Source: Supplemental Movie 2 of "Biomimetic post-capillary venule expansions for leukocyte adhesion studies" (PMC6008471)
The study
The authors build glass-and-PDMS microfluidic devices whose narrow channels widen suddenly, imitating the passage from capillary to post-capillary venule, and use them to test how flow, red blood cells and surface coatings affect leukocyte adhesion.

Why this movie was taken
Most of the paper's assays use isolated leukocytes stained with a fluorescent dye, which might alter cell stiffness; this movie is a check with unstained cells. It is a single brightfield view of whole blood (the study's donors are healthy humans) flowing through device channels coated with the adhesion molecule ICAM-1. There is no fluorescent marker, so colours report no label. Narrow channels and wider expansions are in view. Playback is at real speed (1X). There is no printed clock or scale bar; frame interval, flow direction, exact device version and any coating besides ICAM-1 are not stated for this movie.

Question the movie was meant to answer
How do unstained leukocytes in flowing whole blood behave in the ICAM-1-coated channels, and where in the channels are they?

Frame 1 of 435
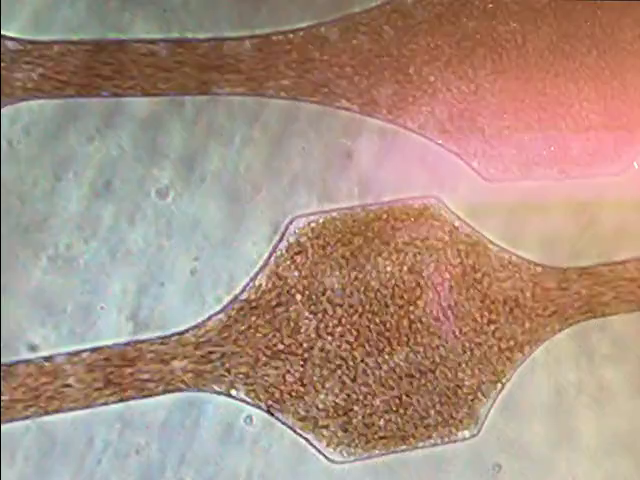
Whole human blood is filling two glass-and-PDMS channels whose narrow stretches widen abruptly, imitating a capillary opening into a post-capillary venule. Red cells dominate, and haemoglobin absorption plus cell outlines give the contrast; the far rarer leukocytes carry no dye. In real venules, flow slows on widening while red cells tend to occupy the core and push the larger, stiffer leukocytes toward the wall, where selectins usually support rolling and activated β2 integrins (LFA-1, Mac-1) bind ICAM-1 for firm arrest. Here ICAM-1 is the only stated coating, so the test is whether unstained leukocytes reach the wall, and whether they hold there or are swept along.

The blood is probably already moving: red cells smear into streaks along the narrow channels but appear as separate grains in the lower expansion, as expected if the same flow slows in a wider section. Red cells pack the core densely, leaving a thin, paler, cell-poor margin along the expansion walls, widest near the corners, where flow is probably slowest. Small pale bodies at the margins and in the narrow channels could be leukocytes, but platelets or plasma gaps remain possible, and one frame cannot show adhesion. Glare over the upper expansion hides its cells, so its paleness says nothing about red-cell density.

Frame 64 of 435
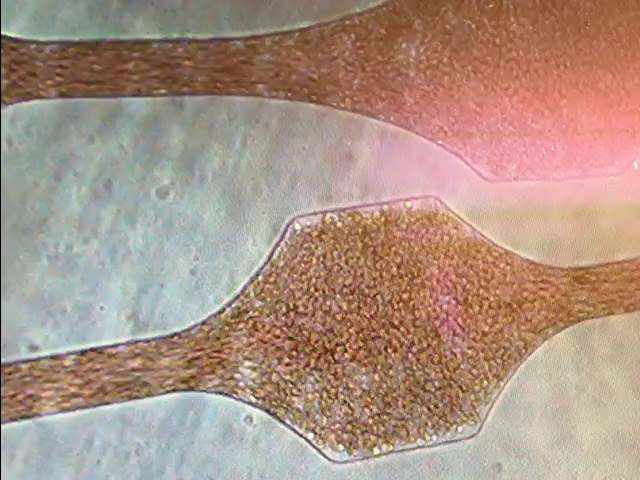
Unstained leukocytes, or cells that behave like them, are travelling slowly along the walls of the lower expansion. Bright, round bodies sit in the cell-poor layer between the red-cell core and the wall, and several can be followed along the upper and lower walls; one covers about two-thirds of the lower wall in 26 frames. Arrows added midway single out two on the upper wall, strengthening the earlier leukocyte reading, though not every bright body need be one. Deformable red cells probably migrate inward and, by collisions, displace stiffer leukocytes outward; in other microchannels, leukocytes marginate best just past sudden widenings (PMC2740820).

All the followed bodies move toward the neck that opens into the longer visible stretch of narrow channel, so that neck is the exit. The picture is frozen while the arrows are up, so the cells' stillness then is a pause in playback. When it resumes, both marked bodies sit just ahead of where they stopped. That continued motion argues against firm ICAM-1 arrest; rolling, brief contacts or drift in slow wall flow all fit.

Paler patches near the exit neck probably reflect locally fewer red cells; leukocyte or platelet clusters are possible.

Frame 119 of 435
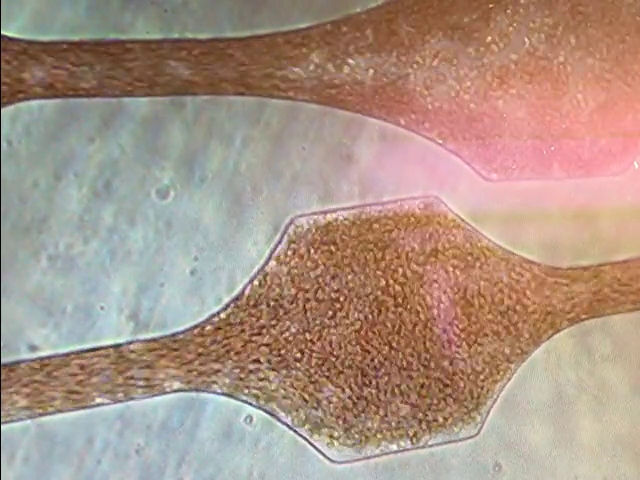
Blood is passing through in parcels of uneven red-cell density, so the haematocrit reaching these expansions fluctuates. In the lower expansion, a denser red-cell region appears off-centre late in the interval, then spreads toward the exit neck, replacing paler blood. In the upper one, a paler, grainy parcel appears deep in the expansion and then reaches its neck, so both channels flow toward the same side. Uneven red-cell mixing or settling upstream probably causes this; leukocyte- or platelet-rich clumps within the pale parcel are possible.

The two bodies marked earlier, the likely leukocytes, keep travelling along the upper wall at a similar pace. The leading one slows to about half that pace at the exit-side corner, rounds it and slides down the exit-side wall. Another body moves along the lower wall to its exit-side corner. This argues against lasting ICAM-1 arrest of the marked cells. Slower corner flow would explain the slowing, though longer contacts with ICAM-1 also fit. By the end fewer bright bodies stand out, perhaps because red cells hide some.

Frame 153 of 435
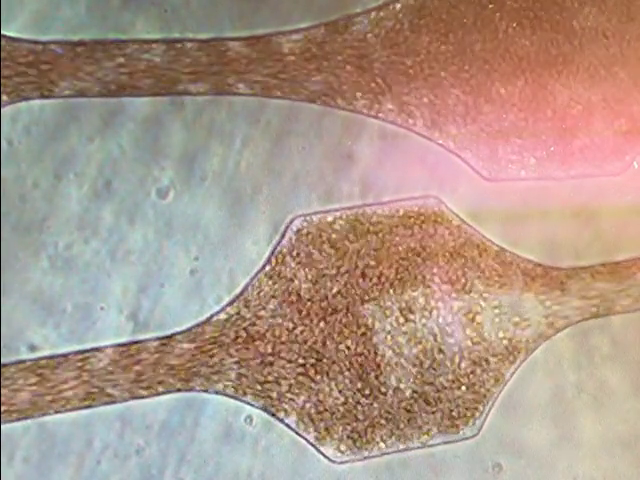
A red-cell-poor parcel is entering the lower expansion through its inflow neck, agreeing with the flow direction shown by the wall bodies. The parcel first appears at the inflow neck late in the interval, then quickly pushes toward the middle as a plume, while dense blood persists above it with a sharp border. Such limited mixing fits laminar flow, where neighbouring streams exchange cells slowly; uneven red-cell supply upstream probably created the parcel. In the upper channel, the earlier pale parcel drains into the narrow channel and more uniform, denser blood replaces it.

Bright, round bodies stand out within the plume. Some may be leukocytes, but they seem too numerous for all to be, and sparse red cells can also look bright as they refract light. They lie within the stream, away from the side walls. The thin wall layer remains, with no bright body clearly held there throughout, so lasting ICAM-1 arrest is still not evident.

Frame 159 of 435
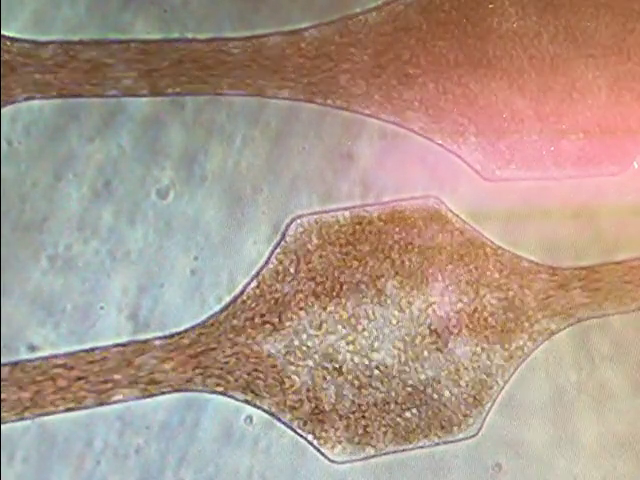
The red-cell-poor parcel is being carried through the lower expansion in the direction already shown by the wall bodies. Its leading edge crosses from mid-chamber almost to the exit neck, changing from a blunt front to a wedge. That shape fits laminar flow, in which midstream cells outrun those near the walls and streamlines converge at the outlet. Denser blood now refills the inflow neck behind it, so the parcel is a finite pocket of low haematocrit rather than lasting dilution. Dense blood still lines both sides, suggesting little cross-stream mixing.

As cells thin out, individual bright, grain-like bodies become visible throughout the pocket and travel with it. Their abundance favours refractile red cells for most; scattered leukocytes could be among them but cannot be picked out.

Bright bodies near the upstream and exit-side walls flicker in and out of view, with none clearly held throughout, so firm ICAM-1 arrest remains unshown. The upper channel stays densely filled, with fewer pale gaps in its narrow stretch.

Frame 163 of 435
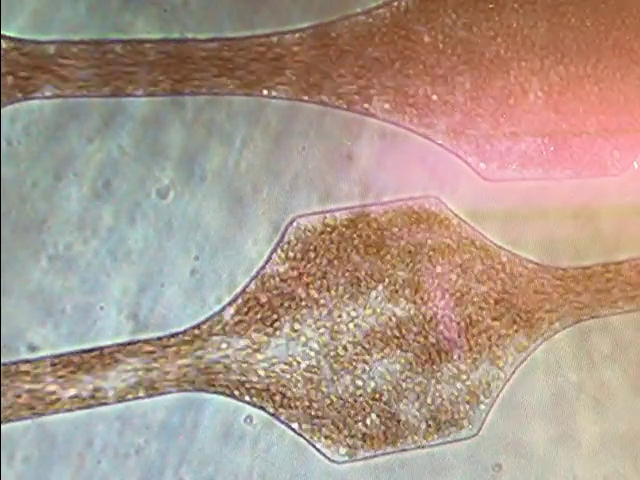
The red-cell-poor pocket is now draining out of the lower expansion, which strengthens the flow direction inferred earlier. Its wedge-shaped tip enters the exit neck, and the pocket then draws out into pale streaks in the narrow channel, bordered by denser blood. Cells there smear into streaks while those in the chamber remain separate grains, as expected when the same flow speeds up in a narrower section.

Behind the pocket, denser blood from the inflow side pushes in as a tongue, leaving pale blood above it and toward the lower inflow-side wall. Faster midstream flow probably drives the tongue ahead while cells nearer the walls lag, though uneven red-cell supply could contribute.

In the upper channel, a few bright bodies stand out along the lower wall near the neck late in the interval. These could be marginated leukocytes, but they appear too briefly to show rolling or ICAM-1 arrest. The abundant grains leaving with the pocket remain mostly red cells by their number.

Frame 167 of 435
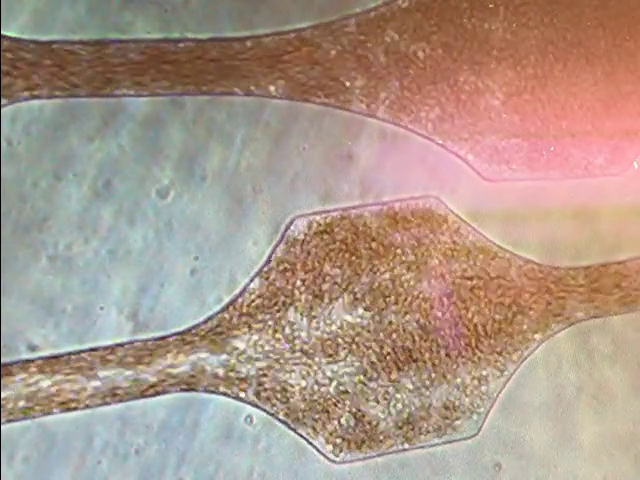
The red-cell-poor pocket keeps draining from the lower expansion, and its cells are stretched as they leave. A nearly cell-free gap just inside the exit slides into the neck and lengthens into pale streaks along the narrow channel. This fits flow that speeds up as the channel narrows, so the front of the pocket pulls ahead of its rear.

Behind it, the tongue of denser blood advances through mid-chamber and divides the remaining pale blood into two limbs, which converge toward the exit. Their borders blur but persist, so exchange between neighbouring streams remains limited. Pale blood also lingers by the lower inflow-side wall, probably because flow is slower there.

Bright bodies along the exit-side wall do not keep their places, and those noted near the upper neck cannot be followed as individuals. Brief leukocyte contacts are possible, but neither rolling nor ICAM-1 arrest is shown. The upper channel remains densely filled, with fewer pale gaps in its narrow stretch.

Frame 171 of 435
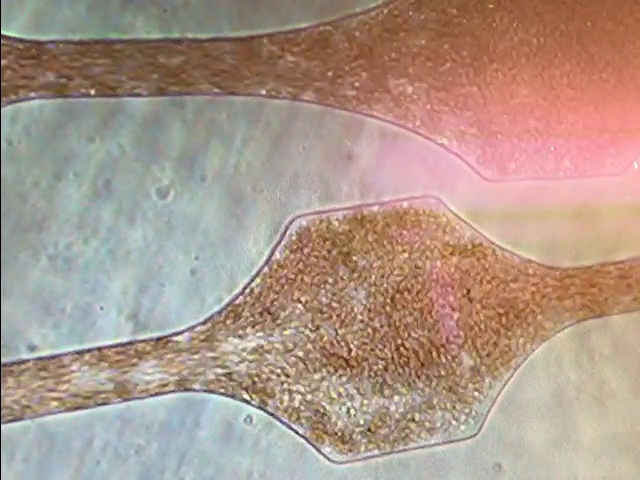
The low-haematocrit pocket is leaving the lower expansion at two speeds, reflecting the velocity profile across the chamber. Its upper, more central limb slides from mid-chamber to the exit neck and feeds pale patches into the narrow channel, while dense blood fills in behind it. The lower limb lags near the lower wall, where its sparse cells remain visible as separate grains. Wall drag and slower flow in the widened side region probably hold it back; this needs no adhesion. The dense tongue now borders this limb along a ragged but persistent edge, so red cells still mix little between streams.

A few bright bodies, possible leukocytes, sit in the cell-poor layer against the upper wall and seem to shift toward the exit between one moment and the next. Their stillness at the very end is a repeated image, so it says nothing about ICAM-1 arrest.

In the upper channel, small pale gaps reappear in the narrow stretch, suggesting slightly uneven red-cell supply again.

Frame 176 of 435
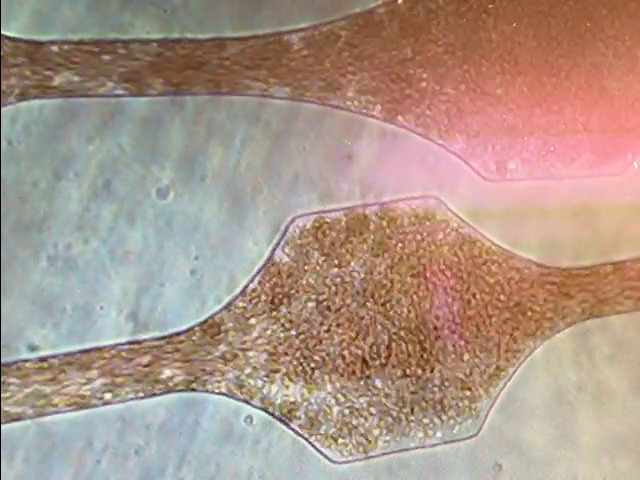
The last of the red-cell-poor pocket is leaving the lower expansion in order of stream speed. The upper limb has largely emptied, and denser blood from the central tongue now occupies its path. In the exit channel, broad pale gaps give way to finer, mixed streaks, so red-cell density there is partly recovering. The lower limb slides along the lower wall toward the exit and remains pale, with separate grains still visible. Its advance supports the earlier reading that slower side flow, rather than adhesion, held it back. Its border with the dense core softens but persists, as expected with limited mixing.

The bright bodies noted on the upper wall can no longer be picked out, so none was held there. A small pale notch appears at the exit-side wall below the upper corner at the end; a leukocyte or a brief plasma gap would fit. Rolling and ICAM-1 arrest remain unshown.

The upper channel stays dense, with small, shifting pale gaps.

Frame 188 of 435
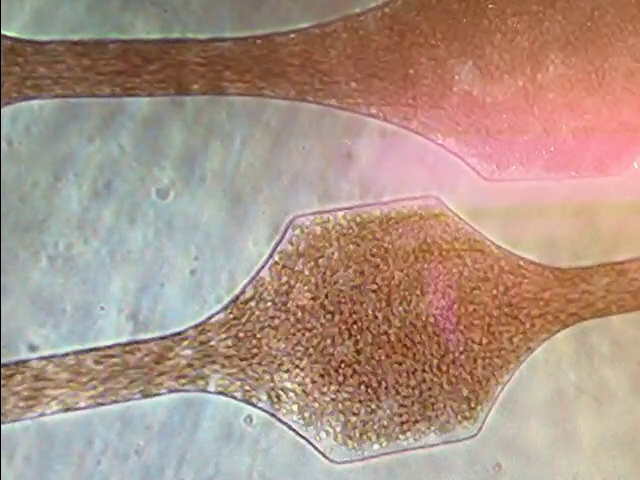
The lower expansion is returning to a dense red-cell core with a thin cell-poor margin, so the low-haematocrit pocket was a passing disturbance. The lower limb shrinks steadily toward the exit-side lower wall, leaving only a narrow fringe of bright grains there and along the floor, while coarse pale gaps in the exit channel give way to finer, more even streaks. Its border with the core, sharp earlier, dissolves into a gradient. Slow drainage beside the wall probably accounts for most of this, with some mixing as red cells collide.

The pale notch on the exit-side wall seems to shift slightly toward the exit and is then lost, leaving a smooth clear layer. That argues against a firmly arrested leukocyte; a drifting or rolling cell, or a plasma gap, still fits.

The upper narrow stretch becomes uniformly dense. A small pale patch appears in its expansion at the end, probably another red-cell-poor parcel, though a leukocyte or platelet clump is possible.

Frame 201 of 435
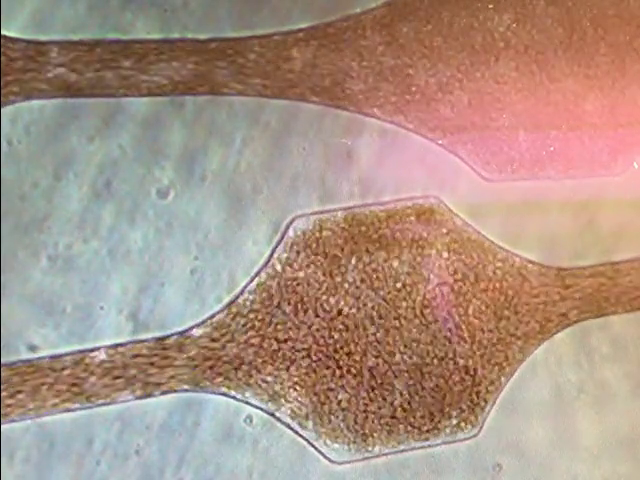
Red cells are refilling the lower expansion up to its thin wall layer, and the last pale blood leaves along the walls. A pale patch appears by the upper corner, slides down the exit-side wall and is largely gone by the end; a whitish cluster near the lower wall likewise shifts toward the exit and breaks up. The exit channel darkens as red-cell density recovers, leaving a few bright bodies at its upper wall. The cluster and these bodies could include marginated leukocytes, but plasma gaps or platelets also fit, and none stays put long enough to show ICAM-1 arrest.

In the upper expansion, the small pale patch reaches the neck and stretches out, and pale streaks later appear in the narrow stretch. Such stretching favours a red-cell-poor parcel over a compact clump. A bright round body appears near its lower wall late on, a plausible leukocyte too brief to track.

Slightly paler blood now spreads into the lower mid-chamber from the inflow side, probably another mild haematocrit dip.

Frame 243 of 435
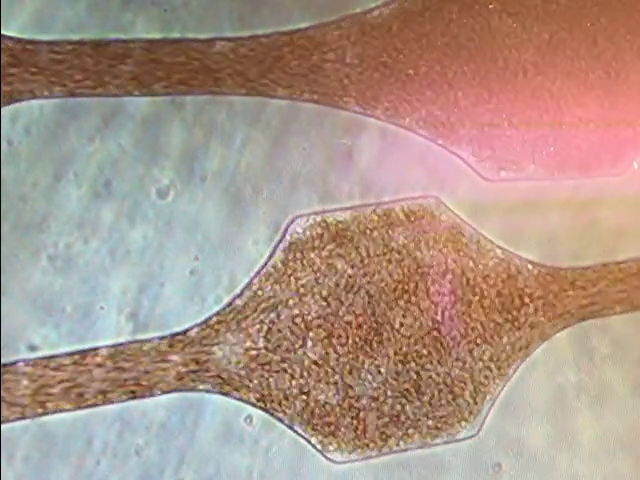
Red-cell density in the lower expansion peaks and then dips again slightly, but this time the thinning is scattered rather than arriving as one sharply bordered pocket. The core is densest around the middle of the interval. Small irregular pale gaps then open across mid-chamber, and one reaches the exit neck at the end. The mild dip I saw starting earlier therefore did not develop directly, because dense blood came first. Uneven red-cell supply probably causes these gaps, though leukocytes lack haemoglobin, so single cells or clumps carried in the core would also look pale.

The best leukocyte candidate is a bright, round body in the cell-poor layer at the upper exit-side corner. Bright bodies gather there and one stands out late, but it is no longer distinct at the end. Slow corner flow or a brief wall contact would explain this, while lasting ICAM-1 arrest would not, unless red cells now hide it.

In the upper channel, pale streaks clear from the narrow stretch and dense blood returns, ending its mild dip.

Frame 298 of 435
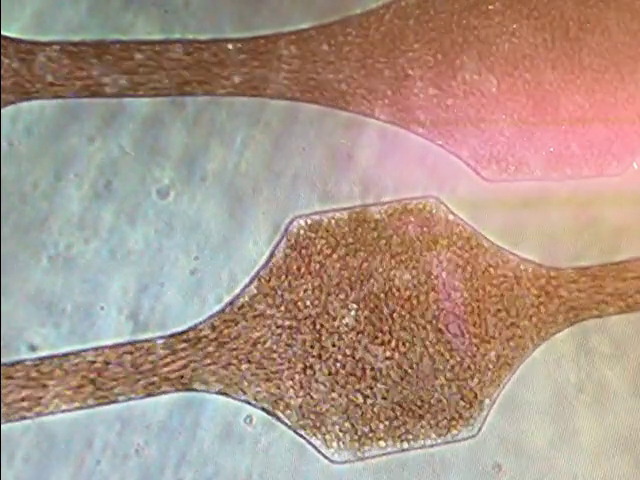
The scattered haematocrit dip clears from the lower expansion centre first, sides last, again reflecting faster midstream flow. Thinner blood initially shifts toward the upper exit-side wall and the lower chamber, while denser blood takes over the middle and reaches the exit neck. The pale lower side then shrinks toward the lower exit-side wall, until the core is almost uniformly dense. Slower flow near the walls explains this lag without adhesion.

Late on, a compact pale cluster appears in mid-chamber, and several small, roundish pale patches appear in the upper narrow stretch after a dense spell. Leukocytes carried among red cells could look like this, but so could small plasma gaps or platelet clumps. If leukocytes, they show that not all are marginated.

Bright bodies line the upper exit-side wall and corner midway, thin out, then reappear at the corner. Such turnover suggests repeated arrivals or slow drift; rolling is possible, but no individual can be followed as arrested on ICAM-1.

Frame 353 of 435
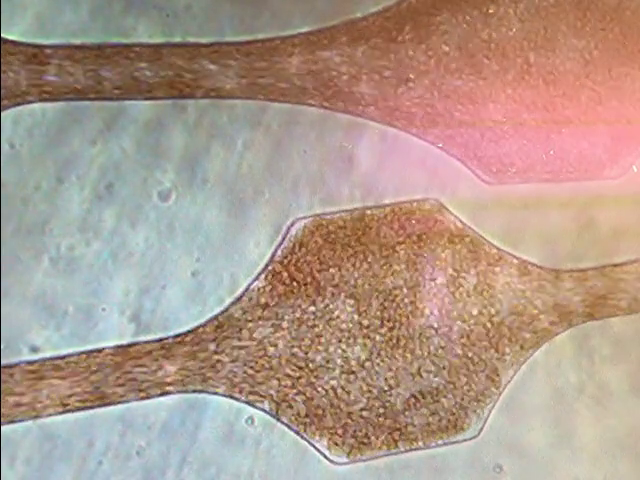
A bright, round body, the clearest leukocyte candidate so far, crosses the whole upper wall of the lower expansion. It enters at the inflow-side corner soon after the interval begins, moves at a nearly steady pace and reaches the exit-side corner about 40 frames later, where it slows and slides down the exit-side wall. Midstream patches cover a similar length in about 10 frames. Late on, a second such body sets out along the same wall. Steady travel argues against firm ICAM-1 arrest; rolling would fit, but so would free drift in slow wall flow. A whitish cluster of bright bodies also forms along the upper exit-side wall and is soon gone, leaving a clear layer.

Meanwhile, after a spell of dense packing, another low-haematocrit parcel enters. Thinner blood first shows at the inflow side, then spreads through mid-chamber toward the exit, while the exit channel is still dense. Darker blood persists by the upper exit-side corner and along the lower side, as expected when midstream cells outrun those near the walls. Its front is more diffuse than that of the sharply bordered pocket. The upper narrow stretch also shows pale gaps at the end, so a shared fluctuation in red-cell supply is possible.

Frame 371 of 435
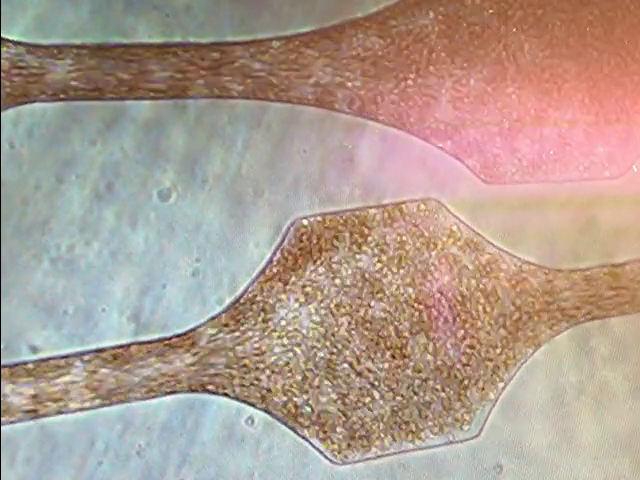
The second low-haematocrit parcel is passing through the lower expansion mainly along a central-to-upper path and is now draining out. Its pale blood lengthens into a wedge toward the exit, and pale streaks then spread along the exit channel, dense at the last note. Dense blood beside the upper exit-side corner lags and shrinks only gradually, again fitting faster midstream flow, while the lower side loosens into separate grains late on. The parcel is arriving in successive pale patches, with no clean dense refill yet, so red-cell supply is probably uneven upstream.

The second bright, round body on the upper wall, a likely leukocyte, travels from mid-wall to the exit-side corner at about the pace of the first. It passes beside densely packed red cells the whole way without stopping. Rolling or drift would fit; ICAM-1 arrest would not.

Pale gaps also persist in the upper channel and extend back into its expansion, strengthening the idea of a shared supply fluctuation. The clear layer at the lower inflow-side corner widens as red cells thin out. A compact whitish patch near the exit could contain leukocytes, platelets or plasma.

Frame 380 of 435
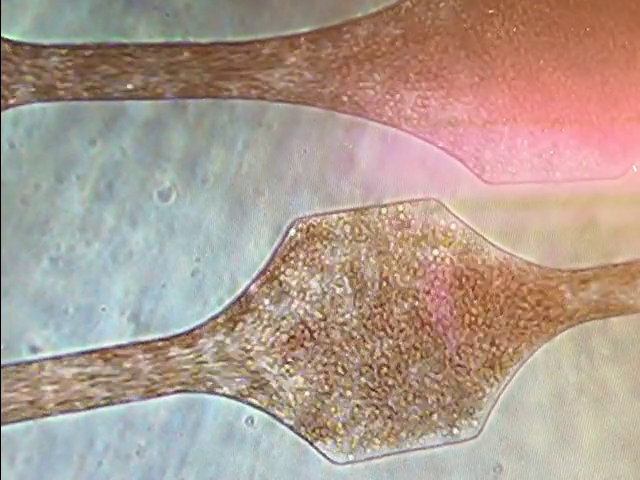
Two bright, round bodies at the wall of the lower expansion now behave most like slow-moving leukocytes. One at the upper exit-side corner rounds the corner and edges down the exit-side wall. Another on the upper wall appears to creep toward the exit. Meanwhile a compact dark clump, probably aggregated or densely packed red cells, covers several times that distance in midstream. Rolling on ICAM-1, brief contacts or simple drift in slow wall flow could all explain this; the cells' rotation is not resolved. The visible movement argues against firm arrest for these two.

Midstream, the compact whitish patch slides into the exit neck and disperses, so it was being carried along. Denser blood then enters from the inflow side and spreads toward mid-chamber, starting the refill while paler blood still lies ahead. The dense strip along the upper exit-side wall thins gradually, again lagging the core. Pale gaps persist in the upper narrow stretch, so its supply remains uneven.

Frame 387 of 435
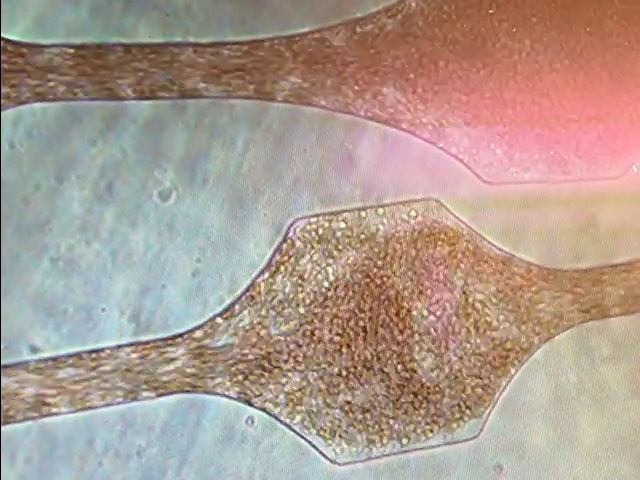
Several round, refractile bodies along the upper wall of the lower expansion, plausible leukocytes, keep travelling far more slowly than the core, strengthening the earlier evidence for slow wall motion. A pair near mid-wall shifts toward the exit at equal speeds, keeping about three body widths between them, and by the end a third follows them in the clear layer. Equal speeds are what cells carried at the same depth in the wall flow would show, but steady rolling on ICAM-1 would look the same. The body at the exit-side corner almost stops, then vanishes from that place in a single step. A brief hold and release would fit, or a red cell covering it; lasting arrest there is not shown.

Meanwhile, dense blood advances from the inflow side across mid-chamber, with its front nearing the exit neck late. Pale blood lags beside the upper exit-side wall, as slower side flow would predict. More pale blood already follows behind, making this a dense parcel, not the stable refill suggested earlier. The upper narrow stretch remains uneven, so red-cell supply is probably still fluctuating.

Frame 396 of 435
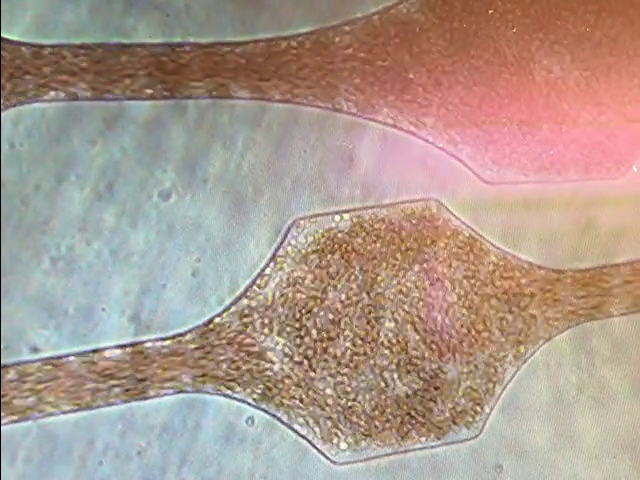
Round, refractile bodies along the upper wall of the lower expansion, the best leukocyte candidates, now travel toward the exit at different speeds and bunch together. The leading pair keeps its spacing at first, then the second gains on the leader and roughly halves the gap. A third, lying slightly farther from the wall, moves about twice as fast as the leader and closes in behind them. Pale midstream patches travel several times faster still. Steady displacement argues against firm ICAM-1 arrest; contacts that slow the leader would fit, but so would drift, with slower flow ahead near the corner and faster flow farther from the wall. Similar grains crowd the exit-side margin, so some may be red cells.

Meanwhile, the dense parcel spreads through the exit neck, and the exit channel darkens. Pale blood beside the upper exit-side wall shrinks last to a thin margin, again reflecting slower side flow. Behind the parcel, small pale gaps cross an otherwise moderately dense core, so the thinning anticipated last time is mild. The upper narrow stretch also becomes denser, consistent with a shared fluctuation in red-cell supply.

